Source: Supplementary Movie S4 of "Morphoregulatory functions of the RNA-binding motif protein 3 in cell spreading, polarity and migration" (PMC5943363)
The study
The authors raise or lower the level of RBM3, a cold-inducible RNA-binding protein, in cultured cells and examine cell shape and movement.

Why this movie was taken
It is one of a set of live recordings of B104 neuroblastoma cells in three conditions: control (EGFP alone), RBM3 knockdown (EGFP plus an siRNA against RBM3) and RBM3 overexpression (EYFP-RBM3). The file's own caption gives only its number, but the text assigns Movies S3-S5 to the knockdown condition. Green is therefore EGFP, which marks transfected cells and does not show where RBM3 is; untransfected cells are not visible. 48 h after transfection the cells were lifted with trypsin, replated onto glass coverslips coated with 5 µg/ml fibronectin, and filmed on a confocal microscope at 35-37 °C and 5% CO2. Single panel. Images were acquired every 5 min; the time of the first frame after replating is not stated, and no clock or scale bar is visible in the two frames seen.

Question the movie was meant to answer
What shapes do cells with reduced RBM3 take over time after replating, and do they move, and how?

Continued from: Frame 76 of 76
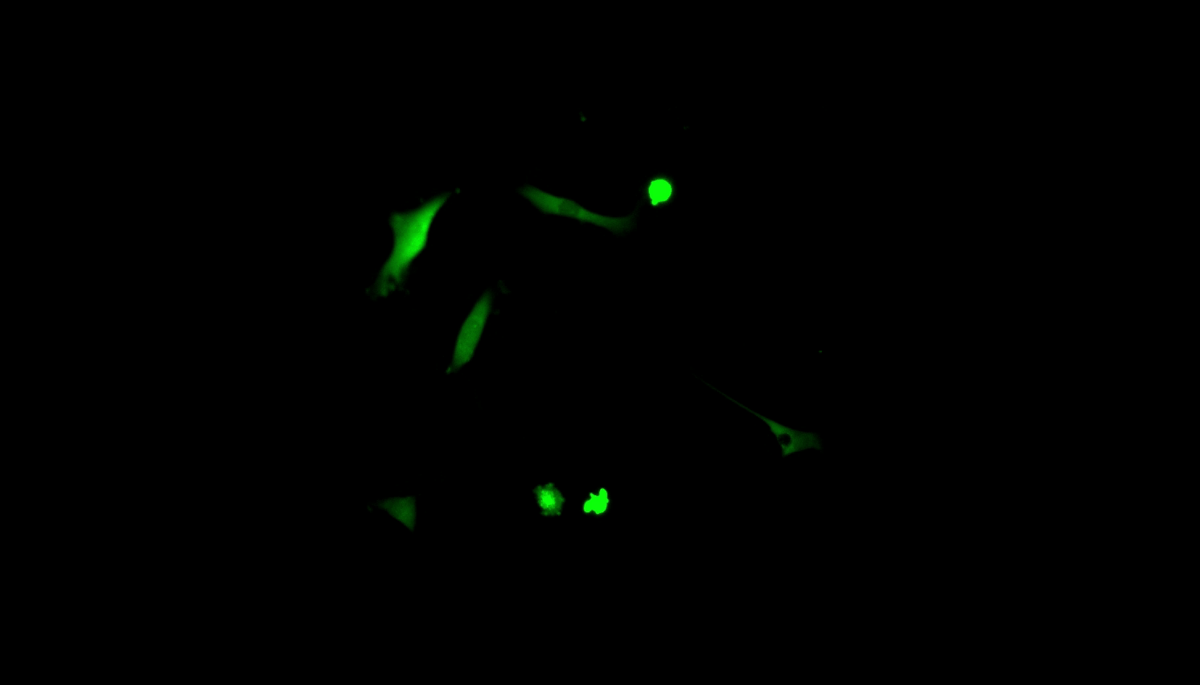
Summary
After trypsin, these B104 cells rebuilt fibronectin adhesions, then alternated protrusion, probably driven by Rac and actin, with myosin-driven contraction. Times count from the first frame. At 0 min seven EGFP-expressing cells were compact and nearly all round. By 50 min some had flattened or become lopsided, two of them within 10 min, and by about 95 min most had broken symmetry and some were moving. From about 115 min attached cells moved in cycles: a front extended, the rear held, and then, often within 5 min, the rear retracted and the body shortened and shifted. Fronts were often replaced: the bright elongated cell reversed repeatedly from about 240 min, and the flattened cell reversed at about 270-300 min. Cells also met. The flattened cell and its bright neighbour touched from about 100 to 130 min, after which the neighbour moved steadily away; two lower-left cells touched at least three times, without a consistent response. Not every cell kept moving. The lowest spindle collapsed at about 205-215 min and stayed put; the uppermost rounded near 255 min and remained round to the end at 375 min. The bright lower cell blebbed throughout without spreading.

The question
The movie answers the shape and movement question clearly for these few cells, but not what RBM3 contributes. Cells began round (frame 1), then became flattened, spindle-shaped, triangular or multi-armed (frames 29, 39), and three ended rounded or knobbly (frame 76). Most attached cells moved, by protrusion followed by sudden rear retraction (frames 20-24, 37-39, 42-46, 58-61). Persistence was usually short, although the right-hand cell kept one direction late on (frames 66-76). The blebbing cell shifted in jumps that may be drift. The presumed control movie of this set, one field, also shows spindles, multi-armed cells and a small unspread lobed cell, so these shapes are not by themselves signs of knockdown. A difference in degree would need more cells, matched speeds and areas, and a measure of RBM3 in each cell.

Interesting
1. The long spindle became a sphere and began to re-spread within about 10 min (frames 54-56), while the uppermost cell stayed round for two hours without dividing. This could mean reversible contraction versus arrest or early death. I am sure of the shapes, not the causes. Test with a RhoA activity sensor, ROCK inhibition, and DNA and death dyes.

2. The long spindle's body and distant tip moved in opposite directions, joined by a thread (frames 29-32 and 43-49), although the body later followed toward the tip (frames 55-61). The tip may keep its own adhesions and actin, nearly uncoupled from the body. I am fairly sure of the link, seen on several occasions, and unsure of the tip's autonomy. Test with paxillin and F-actin reporters, and laser cutting of the thread.

3. The right-hand cell looped cytoplasm around a small dark, round spot (from frame 29), left it ringed (frame 35), returned, enclosed it (frame 40) and then carried it to the end, sometimes opening at the edge. The spot is about half as wide as a rounded cell, and uptake of unlabelled debris or a bead-like object fits best; a vacuole made within the cell fits poorly. I am confident of the sequence, not of the object's identity. Test with transmitted light, membrane dye and z-stacks.

